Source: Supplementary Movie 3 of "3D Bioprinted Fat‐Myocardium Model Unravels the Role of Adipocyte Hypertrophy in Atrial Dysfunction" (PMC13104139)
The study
The authors bioprint human adipose stromal cells in a GelMA-collagen gel as a hollow ring (4 mm outer, 2 mm inner diameter, 0.3 mm high) and differentiate them into adipocytes, either lean (Adi) or enlarged by 6 days of palmitate (OAdi, obese-like). Atrial cardiomyocytes made from human induced pluripotent stem cells (a-iCMs) are then printed into the core, and the authors test how the adipocytes affect them.

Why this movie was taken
It is part of the recording of spontaneous beating of a-iCMs in co-culture. It shows one condition, a 3D OAdi a-iCM construct at day 5 of co-culture. Single brightfield panel, greyscale, no fluorescent marker; contraction can be seen only as movement of the tissue. Which part of the construct is in view is not stated. Recorded in real time for 40 s, of which 15 s are shown (450 frames, so about 30 per second). The authors may have added an arrow in some frames. No printed clock in the frames seen. Scale bar 50 µm.

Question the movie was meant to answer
Does the tissue move spontaneously, where in the field, and with what timing?

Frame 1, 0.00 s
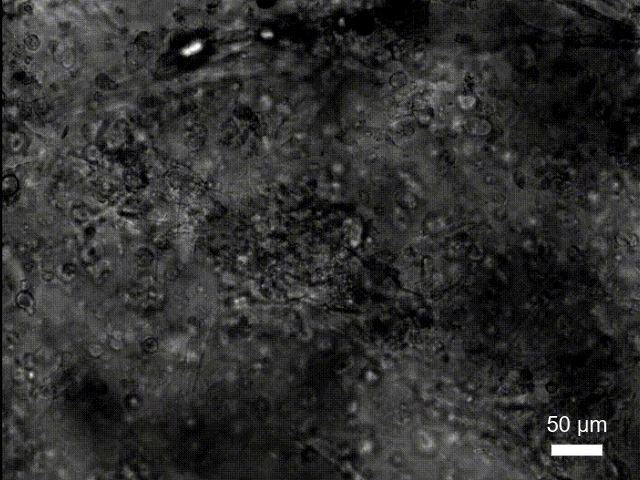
Atrial cardiomyocytes derived from human stem cells share this gel with adipocytes enlarged by palmitate, and the movie asks whether the muscle cells still beat on their own. In cardiomyocytes generally, spontaneous depolarisation opens L-type calcium channels, the entering calcium releases more from the sarcoplasmic reticulum, and sarcomeres shorten until calcium is pumped away. Gap junctions pass the excitation between touching cells, so a connected cluster can contract as one and tug the soft GelMA-collagen around it. Enlarged adipocytes could alter this rhythm through released fatty acids and cytokines, but one condition alone cannot show such an effect.

At this instant the tissue is a patchy, three-dimensional mixture rather than a continuous aligned muscle sheet. A dense granular aggregate about 150 µm across, probably packed cells and possibly cardiomyocytes, borders gel holding scattered rounded bodies, many roughly 10–20 µm wide, that could be single cells, lipid-filled adipocytes or dead cells. Elongated strands nearby may be spread stromal cells or matrix fibres. Without a marker, brightfield texture cannot settle these identities. A still frame also cannot tell contraction from rest, so this is only a reference position: repeated, recoiling displacement would indicate beating, whereas steady one-way movement would suggest drift.

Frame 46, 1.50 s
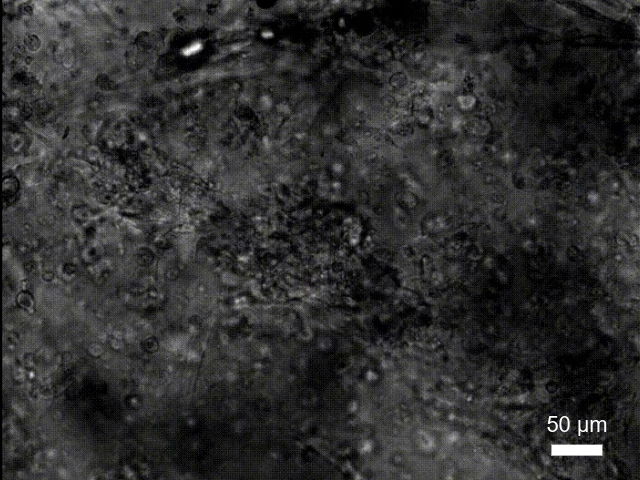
A contraction starts at the end of this interval, after about 1.4 s of rest. From about 1.45 s the packed aggregate's shoulder side, lower margin and bright upper-edge body begin to move, and by 1.50 s they are displaced by roughly 1.5 µm; the dark line along the lower margin loses its earlier outline. The neighbouring cluster starts within about 0.05 s and has already shifted by nearly 1 µm. Rounded bodies in the gel below stay in place, so the construct is not drifting as a whole.

This abrupt onset after a pause fits a calcium-triggered contraction of cardiomyocytes in or beneath the aggregate, which supports the earlier guess that it contains muscle cells. The cluster's nearly simultaneous start could mean that its cells are excited too, through gap junctions, or that they are pulled through the matrix. Without visible recoil yet, neither a completed beat nor a rate can be claimed.

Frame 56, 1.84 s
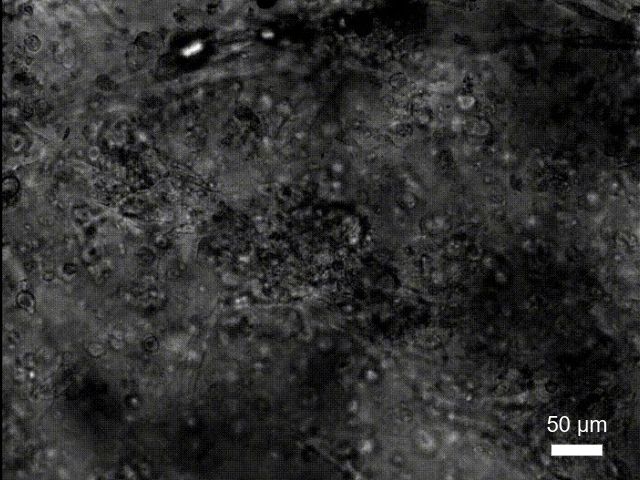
The contraction that began at about 1.47 s reaches its peak. The aggregate's shoulder side and lower margin are drawn in by about 2.5 µm and the bright upper-edge body by about 2 µm, most of it by 1.67 s, after which the cells hold nearly steady to 1.84 s. The pull has a centre: the shoulder side moves toward the upper-edge body, while the opposite half of the aggregate and the neighbouring cluster, displaced by 1.4 and 1.8 µm, move toward it from the other side. The tissue therefore gathers onto the shoulder half of the aggregate, where the strongest shortening probably lies. Rounded bodies in the gel below shift by less than 0.5 µm. Some outlines also soften, so part of the movement is probably along the viewing axis.

In cardiomyocytes generally, force outlasts the electrical upstroke because calcium must be pumped back before cross-bridges release, so a fast start and slower later phase fit a beat. Passive settling of the gel would not draw tissue inward from several sides. No recoil has come yet, so the cycle remains incomplete.

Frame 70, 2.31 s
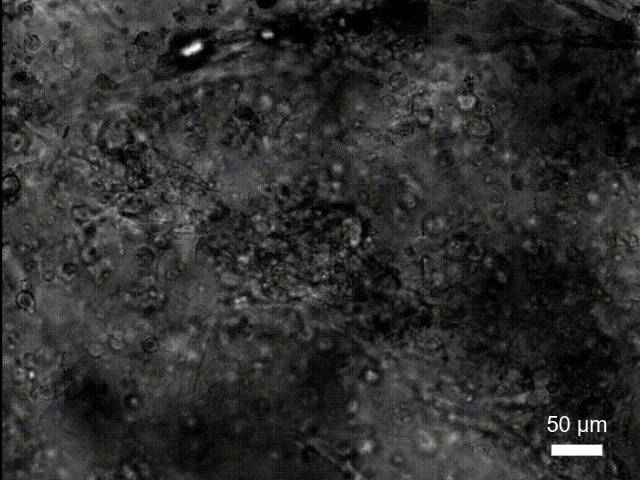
The cells hold the contraction and then begin to relax at the end of this interval. Displacement of the aggregate's shoulder side falls only a little, from about 2.6 µm at 1.84 s to 2.3 µm at 2.07 s, then faster, reaching about 1.1 µm at 2.31 s. The movement is back toward the starting position, so this is recoil from the first contraction and not a second twitch. The lower-margin line is still incomplete and the granules have not fully resettled. The neighbouring cluster returns in step, halfway back at the same moment, while the rounded bodies in the gel below hold their places.

A plateau followed by faster return fits calcium staying high for a while and then being cleared, so that cross-bridges release and stretched cells and matrix spring back. The contraction has so far stayed above half of its peak for about 0.8 s. In atrial engineered heart tissue paced at 3 Hz, contraction takes about 80 ms to peak and about 120 ms to relax (PMC6294072), so this one is slow. Slow beating, immature calcium reuptake or drag from the soft gel could each prolong it; the movie cannot separate them.

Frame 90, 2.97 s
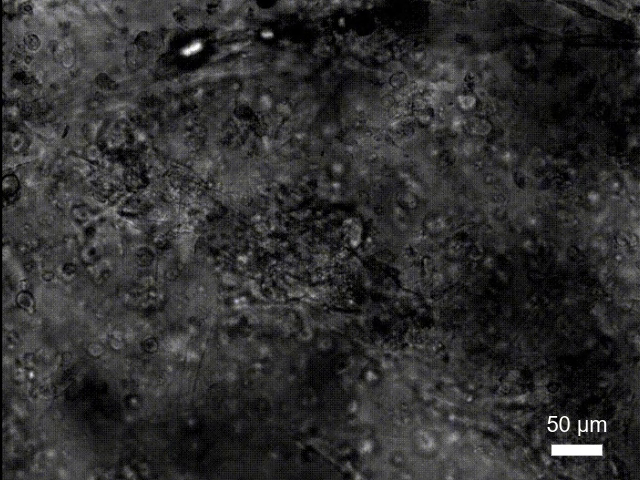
The cells finish relaxing from their first contraction and then rest. Displacement of the aggregate's shoulder side drops from about 1.1 µm at 2.31 s to 0.2 µm at 2.54 s and is no longer measurable at 2.97 s. The dark line at the lower margin and the strand at the shoulder regain their starting outlines, and the neighbouring cluster comes back with them. The rounded bodies in the gel below stay in place throughout.

The full return completes one reversible cycle, lasting about 1.1 s from onset near 1.47 s to near rest at about 2.55 s. In cardiomyocytes generally, SERCA and the sodium-calcium exchanger clear calcium, cross-bridges release, and titin and the stretched matrix restore length. A return to the same positions argues against settling or drift of the gel. The lower-margin line, sharp at rest and lost during contraction, is a useful landmark for the phase of the beat. One cycle does not give a rate.

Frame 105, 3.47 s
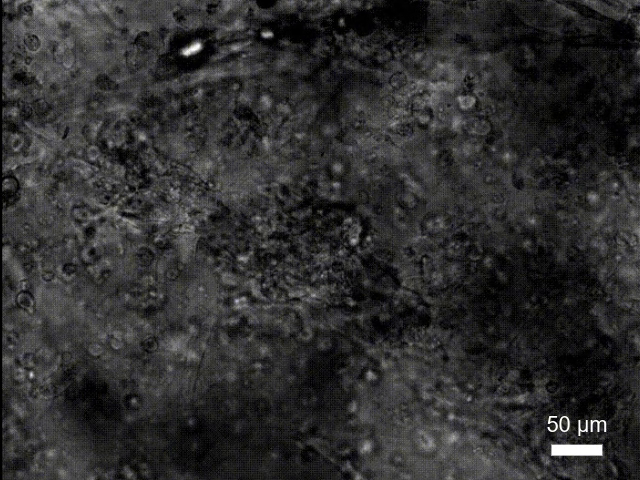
The cells fire a second contraction at the end of this interval, after resting from about 2.6 to 3.4 s. It starts near 3.41 s and by 3.47 s the lower margin, shoulder and bright upper-edge body have moved by about 1.5 µm, with the lower-margin line and shoulder strand losing definition. The neighbouring cluster has moved by about 0.7 µm in the same direction as before. Rounded bodies in the gel below hold still, which argues against drift of the construct.

A second abrupt onset in the same places makes spontaneous, repeated beating much more likely than gel settling. It follows the first by about 1.9 s, equivalent to about 31 beats per minute, but one interval is not a rhythm. Between beats, spontaneously active cardiomyocytes generally depolarise slowly through pacemaker current and sodium-calcium exchange until threshold is reached. Recoil after this contraction is still to be seen.

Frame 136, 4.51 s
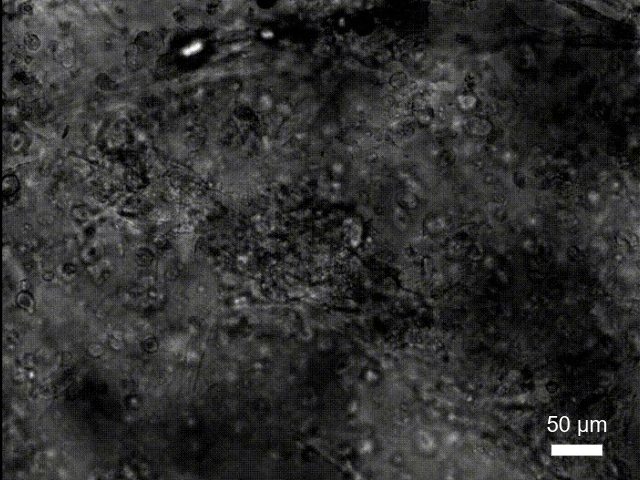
The cells complete their second contraction and relax. The aggregate's shoulder side reaches a displacement of about 2.6–2.7 µm between 3.57 and 3.81 s, eases slowly to about 1.9 µm at 4.18 s, then returns quickly, passing half height near 4.28 s and falling to about 0.4 µm at 4.51 s. The upper-edge body regains its smooth, elongated outline early in the return, and the lower-margin line and shoulder strand come back late. The neighbouring cluster follows the same rise, plateau and fall, while the rounded bodies in the gel below stay put.

The shape of this beat closely matches the first: a fast rise, a plateau of a few tenths of a second, then a faster recoil, with about 0.8 s spent above half height. Such a repeat is expected if the same group of cardiomyocytes shortens each time against the same attachments. The small displacement left at 4.51 s suggests a slow tail, perhaps the viscoelastic gel creeping back after the sarcomeres have released.

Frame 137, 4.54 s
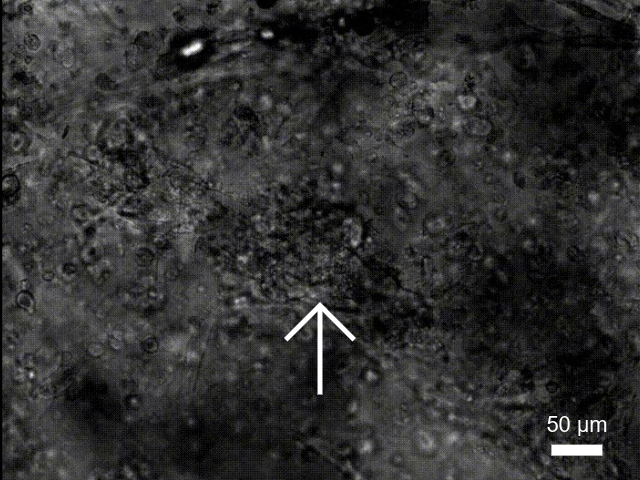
The cells have almost finished relaxing from the second contraction, and nothing further can be seen over this single frame of about 0.03 s. The granular texture, shoulder strand and elongated bright body keep the near-resting positions reached at 4.51 s, with a few tenths of a micrometre still to recover at the margin. Calcium has probably been largely cleared, and the cells are entering the quiet phase in which pacemaking cardiomyocytes drift back toward threshold.

The authors' arrow now appears, its tip at the aggregate's lower margin. Their caption says that it indicates a skipped beat, so it flags a moment in the rhythm and should not be read as marking where contraction starts. With a spacing of about 1.9 s, the next contraction would be due near 5.35 s. The arrow partly covers the hooked strand, but the shoulder strand, upper-edge body and neighbouring cluster remain clear landmarks.

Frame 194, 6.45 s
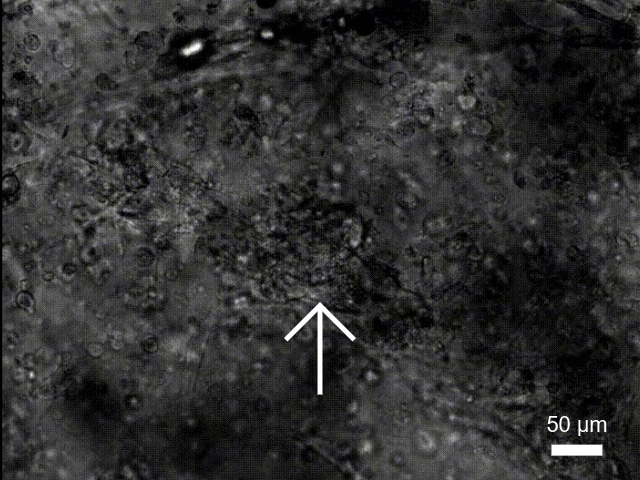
The cells miss a beat. A contraction was due near 5.35 s, but from about 5 s to 6.45 s the aggregate, its shoulder strand, the upper-edge body and the lower-margin line stay at their resting positions. Any movement at the margin is 0.2 µm or less, under a tenth of a normal beat. The neighbouring cluster does not beat on its own either. A brief change in texture near 5.3 s also affects the still gel, so it comes from video processing and not from contraction.

Because the aggregate and the cluster fall silent together, the failure probably lies in the shared trigger and not in one patch of muscle. The pacemaking cells may not have reached threshold, or their impulse may not have invaded the surrounding cells. A failure of calcium release after a normal action potential would look the same, since only movement is seen here. In pacemaker cells, chance variation in ryanodine-receptor calcium release affects rhythm, and exit block can cause pauses (PMC4337365). This pause is what the authors' arrow marks.

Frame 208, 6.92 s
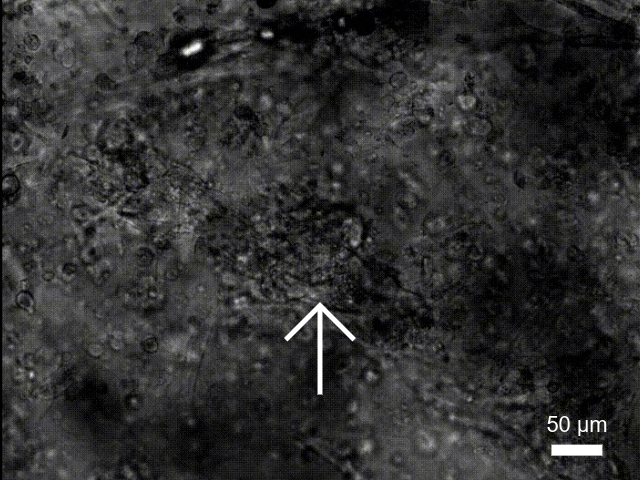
The pause continues: the cells stay at rest from 6.45 to 6.92 s, about 1.5 s after the missed beat was due and 3.5 s after the last onset. The upper-edge body, shoulder strand and granules keep their resting positions to within about 0.1 µm, and so does the neighbouring cluster. The slow tail of recoil seen after the second beat is gone, so cells and matrix have had time to reach full rest.

No extra beat fills the gap, which means that no other site in view takes over when the usual trigger fails. In spontaneously active cardiomyocytes generally, a long diastole reflects slow depolarisation or a trigger that fails to spread. The slight softening of fine texture at 6.92 s comes without movement and reflects video processing.

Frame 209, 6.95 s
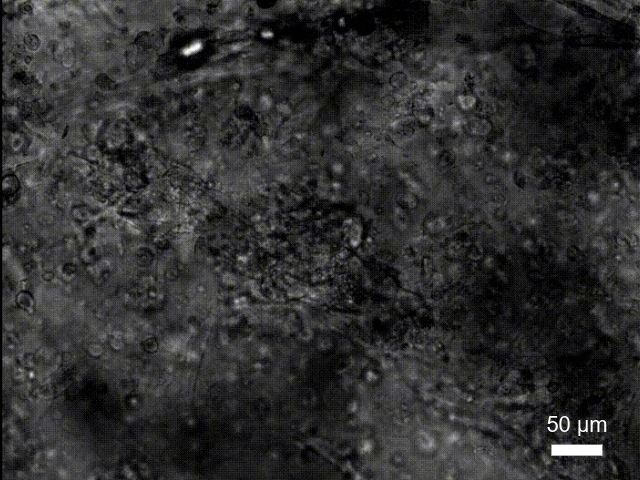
The cells are still at rest, with no measurable movement over this single frame of about 0.03 s. The bright granules along the lower margin, the elongated body at the upper edge and the ring at the hooked strand's tip all keep their positions, now 3.5 s after the last contraction began.

The authors' arrow is gone after about 2.4 s on screen. It spanned the time when a contraction was due and none came, as expected for a marker of a skipped beat. The hooked strand is uncovered again. If the pacemaker kept its roughly 1.9 s cycle through the pause and only one impulse failed, the next contraction would be due near 7.3 s; a reset pacemaker could fire at any time.

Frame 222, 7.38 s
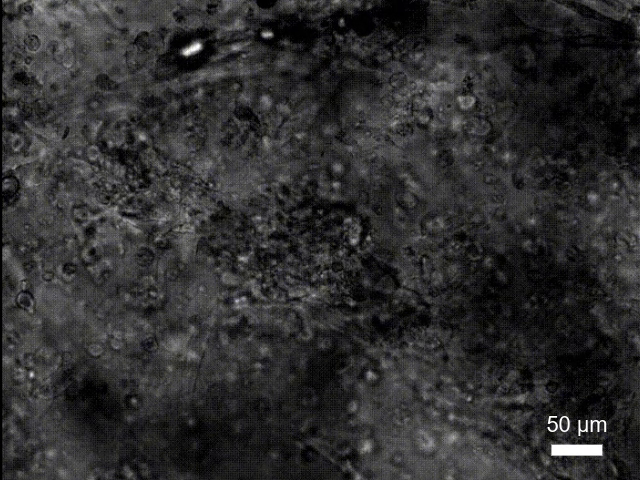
The cells contract again at the end of this interval, which ends the pause. Movement starts near 7.32 s and by 7.38 s the lower margin, shoulder and upper-edge body have shifted by 1.5–1.9 µm; the lower-margin line disappears, and the upper-edge body turns more granular. The neighbouring cluster, slightly behind, has moved by about 1 µm. The hooked strand and the rounded bodies in the gel below have hardly moved yet.

About 3.9 s separate this onset from the one at 3.41 s, almost exactly twice the earlier 1.9 s spacing. That is what one dropped beat in an otherwise steady rhythm would give, and it slightly favours a pacemaker that kept time while one impulse failed to produce a contraction, for example through exit block. A pause of this length could also arise by chance, and a single gap cannot decide. The enlarged adipocytes may contribute: in rat cardiomyocytes, factors released by human epicardial fat lower the inward rectifier current and connexin43 (PMC9558493). This movie alone cannot show that link.

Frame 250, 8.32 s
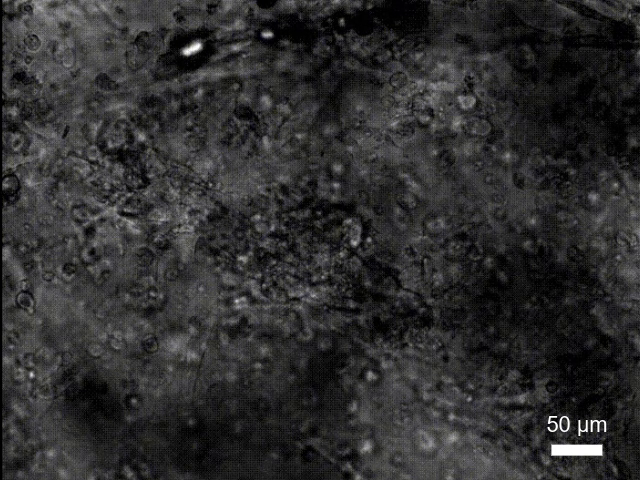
The contraction that began near 7.32 s peaks and then relaxes. The shoulder side is displaced by up to about 2.7 µm near 7.65 s, eases to about 2.4 µm at 7.85 s, passes half height near 8.18 s and is within 0.5 µm of rest at 8.32 s. The lower-margin line and the shoulder strand reappear late in the return, and the upper-edge body is smooth again. The neighbouring cluster moves by about 1.6 µm toward the aggregate and back on the same schedule; the far granules and hooked strand shift by less than 1 µm, and the gel below by less than 0.5 µm.

Despite the 3.9 s pause before it, this beat has nearly the same size, direction and duration as the first two. After a rest, heart muscle often contracts more strongly because the sarcoplasmic reticulum has gained calcium. No such gain is clear here, perhaps because these immature cells rely more on calcium entry or because the gel limits shortening. Falling smoothly over about 0.3–0.4 s, the recoil looks like true relaxation.

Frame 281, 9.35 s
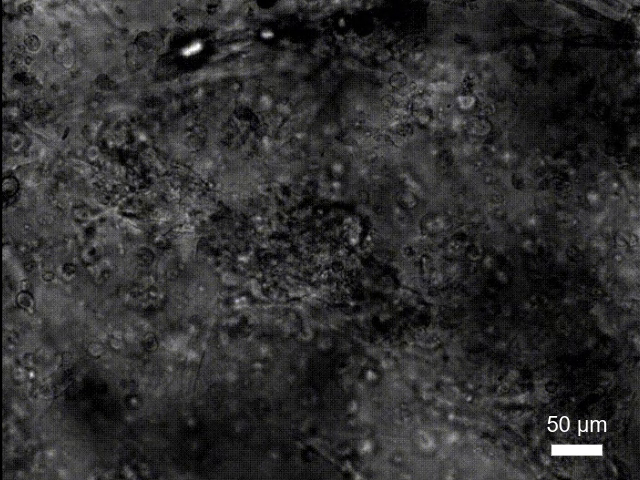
The cells contract again at the end of this interval, after about 0.8 s of rest. Movement starts near 9.25 s and by 9.35 s the shoulder has shifted by about 2.2 µm and the lower margin and upper-edge body by 1.5–1.7 µm; the body turns granular, the lower-margin line breaks up and the shoulder strand fades. The neighbouring cluster is displaced by about 1 µm toward the aggregate, and the bright granules at the opposite end have begun to follow.

This onset comes about 1.9 s after the last, so the cells resume the pre-pause spacing at once. The onsets near 1.47, 3.41, 7.32 and 9.25 s fit a cycle of about 1.95 s, about 31 beats per minute, with one contraction missing near 5.35 s. Immediate return to the old spacing suggests that the pacemaking cells kept working through the pause. It argues against a general slowing, in which intervals would lengthen before the gap or recover gradually afterwards.

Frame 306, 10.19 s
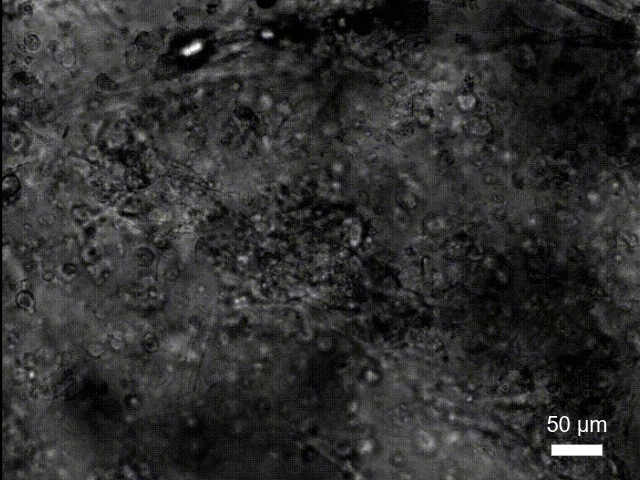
The cells relax from the contraction that began near 9.25 s. The shoulder side stays displaced by about 2.6 µm to 9.65 s, has eased to 1.6 µm by 10.06 s, passes half height near 10.12 s and is back to about 0.6 µm at 10.19 s. The elongated body is smooth again, and the dark lower-margin line reappears. The neighbouring cluster recoils at the same time, and the bright granules at the opposite end return from a shift of less than 1 µm.

Each contraction so far has spent about 0.8 s above half height, whatever the rest before it. That constancy suggests that the length of the contraction is set by the cells' own calcium handling and by the load of the gel, not by the interval between beats. Such a long contraction is unusual for atrial cells, though slow beating, immature calcium reuptake or drag from the gel could prolong it.

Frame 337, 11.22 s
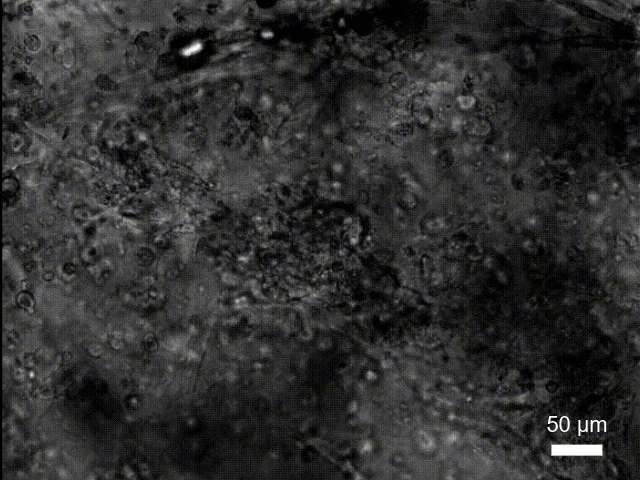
The cells contract again at the end of this interval, after about 0.8 s of rest. Movement starts near 11.12–11.16 s and by 11.22 s the shoulder has shifted by about 2 µm and the upper-edge body by 1.7 µm; the body has turned granular, the lower-margin line is lost, and a dark rounded outline appears among the rearranged granules above. The neighbouring cluster is drawn toward the aggregate by about 1.1 µm, so it joins in; the opposite end's granules and the hooked strand have moved by about half a micrometre, and the gel below hardly at all.

The interval, about 1.9 s, matches those before the pause and after it. Such regularity suits a slow intrinsic pacemaker; native atrial muscle shows no automaticity, whereas stem-cell-derived atrial tissue beats on its own for reasons not fully understood (PMC6294072). Apart from the dropped beat, the rhythm so far is steady.

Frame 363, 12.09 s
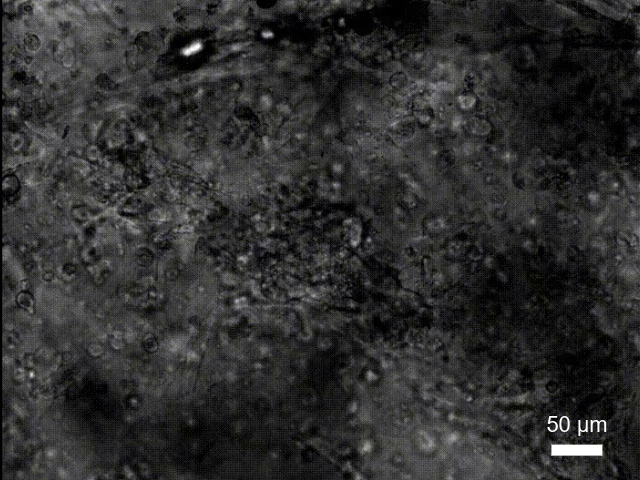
The cells complete another contraction–relaxation cycle. The shoulder side peaks at about 2.6 µm near 11.4–11.5 s, has eased to 1.3 µm at 11.96 s and is back to about 0.5 µm at 12.09 s. The dark rounded outline among the shoulder-side granules is gone, the lower-margin line has returned, and the elongated body is smoother. The neighbouring cluster, displaced by about 1.7 µm at the peak, returns in step. Return to the same resting shape fits sarcomeres releasing while cells and matrix spring back.

The pattern of pull has been nearly identical in every beat: the aggregate's far half and the cluster move one way, the shoulder side and the gel beyond it move the other, and they meet over the shoulder half of the aggregate. A repeat this exact suggests one mechanically connected region driven from the same trigger each time. Movement in the cluster and outer gel starts at most a frame or two after the aggregate's, too close to tell electrical spread from passive pull.

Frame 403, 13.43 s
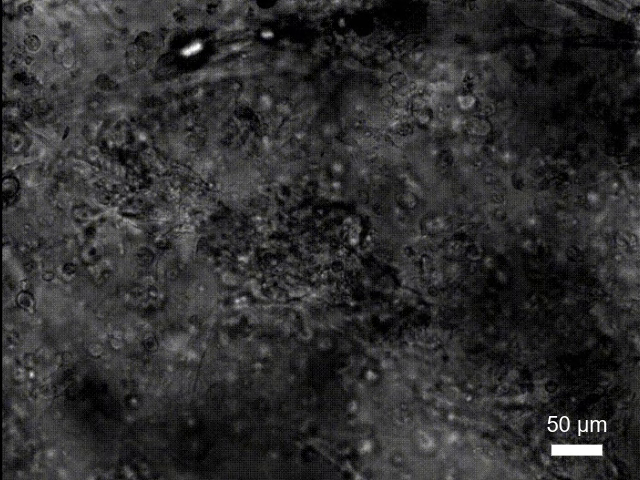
The cells contract again at the end of this interval, after resting for about 1.1 s. Movement starts near 13.36 s and by 13.43 s the shoulder has shifted by about 2.2 µm and the upper-edge body, granular again, by 1.8 µm; the shoulder-side lower-margin line is broken, and the dark rounded outline seen at the 11.22 s view is back. The neighbouring cluster moves by about 1 µm with them, while the hooked strand and the rounded bodies in the gel below have hardly moved yet. The same structures reaching the same altered shape again fits one group of cardiomyocytes shortening repeatedly and pulling on the same attachments.

This onset comes about 2.2 s after the last, some 15% longer than the 1.9 s intervals on either side of the pause. The rhythm is thus irregular in two ways: one dropped beat and a milder lengthening. In sinoatrial cells, such beat-to-beat variation has been traced mainly to random calcium release, with the pacemaker current steadying the rate (PMC4062511); whether that holds in these cells is not shown here.

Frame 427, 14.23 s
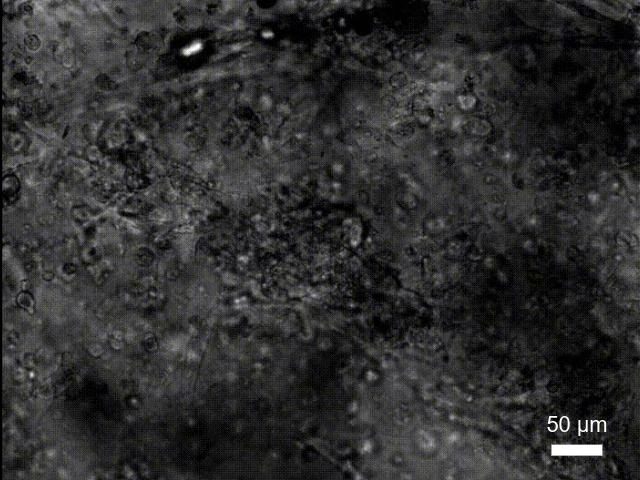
The cells relax from the contraction that began near 13.36 s. The shoulder side is still displaced by about 2.5 µm at 13.80 s, has eased to 1.6 µm at 14.10 s and is back to about 0.7 µm at 14.23 s. The upper-edge body returns first, nearly at rest by 14.23 s, while the lower margin still has about 0.8 µm to go. The dark rounded outline has faded, and the lower-margin line is returning. The neighbouring cluster recoils at the same time and by a similar fraction.

The body recovering ahead of the margin, as in the earlier relaxations, suggests that parts of the aggregate are pulled back at different speeds, as expected where cells meet gel of uneven stiffness. Despite the longer interval before it, this beat is about as large as the others and lasts about as long, with close to 0.8 s above half height. The irregularity therefore affects when the cells beat more than how strongly they contract.

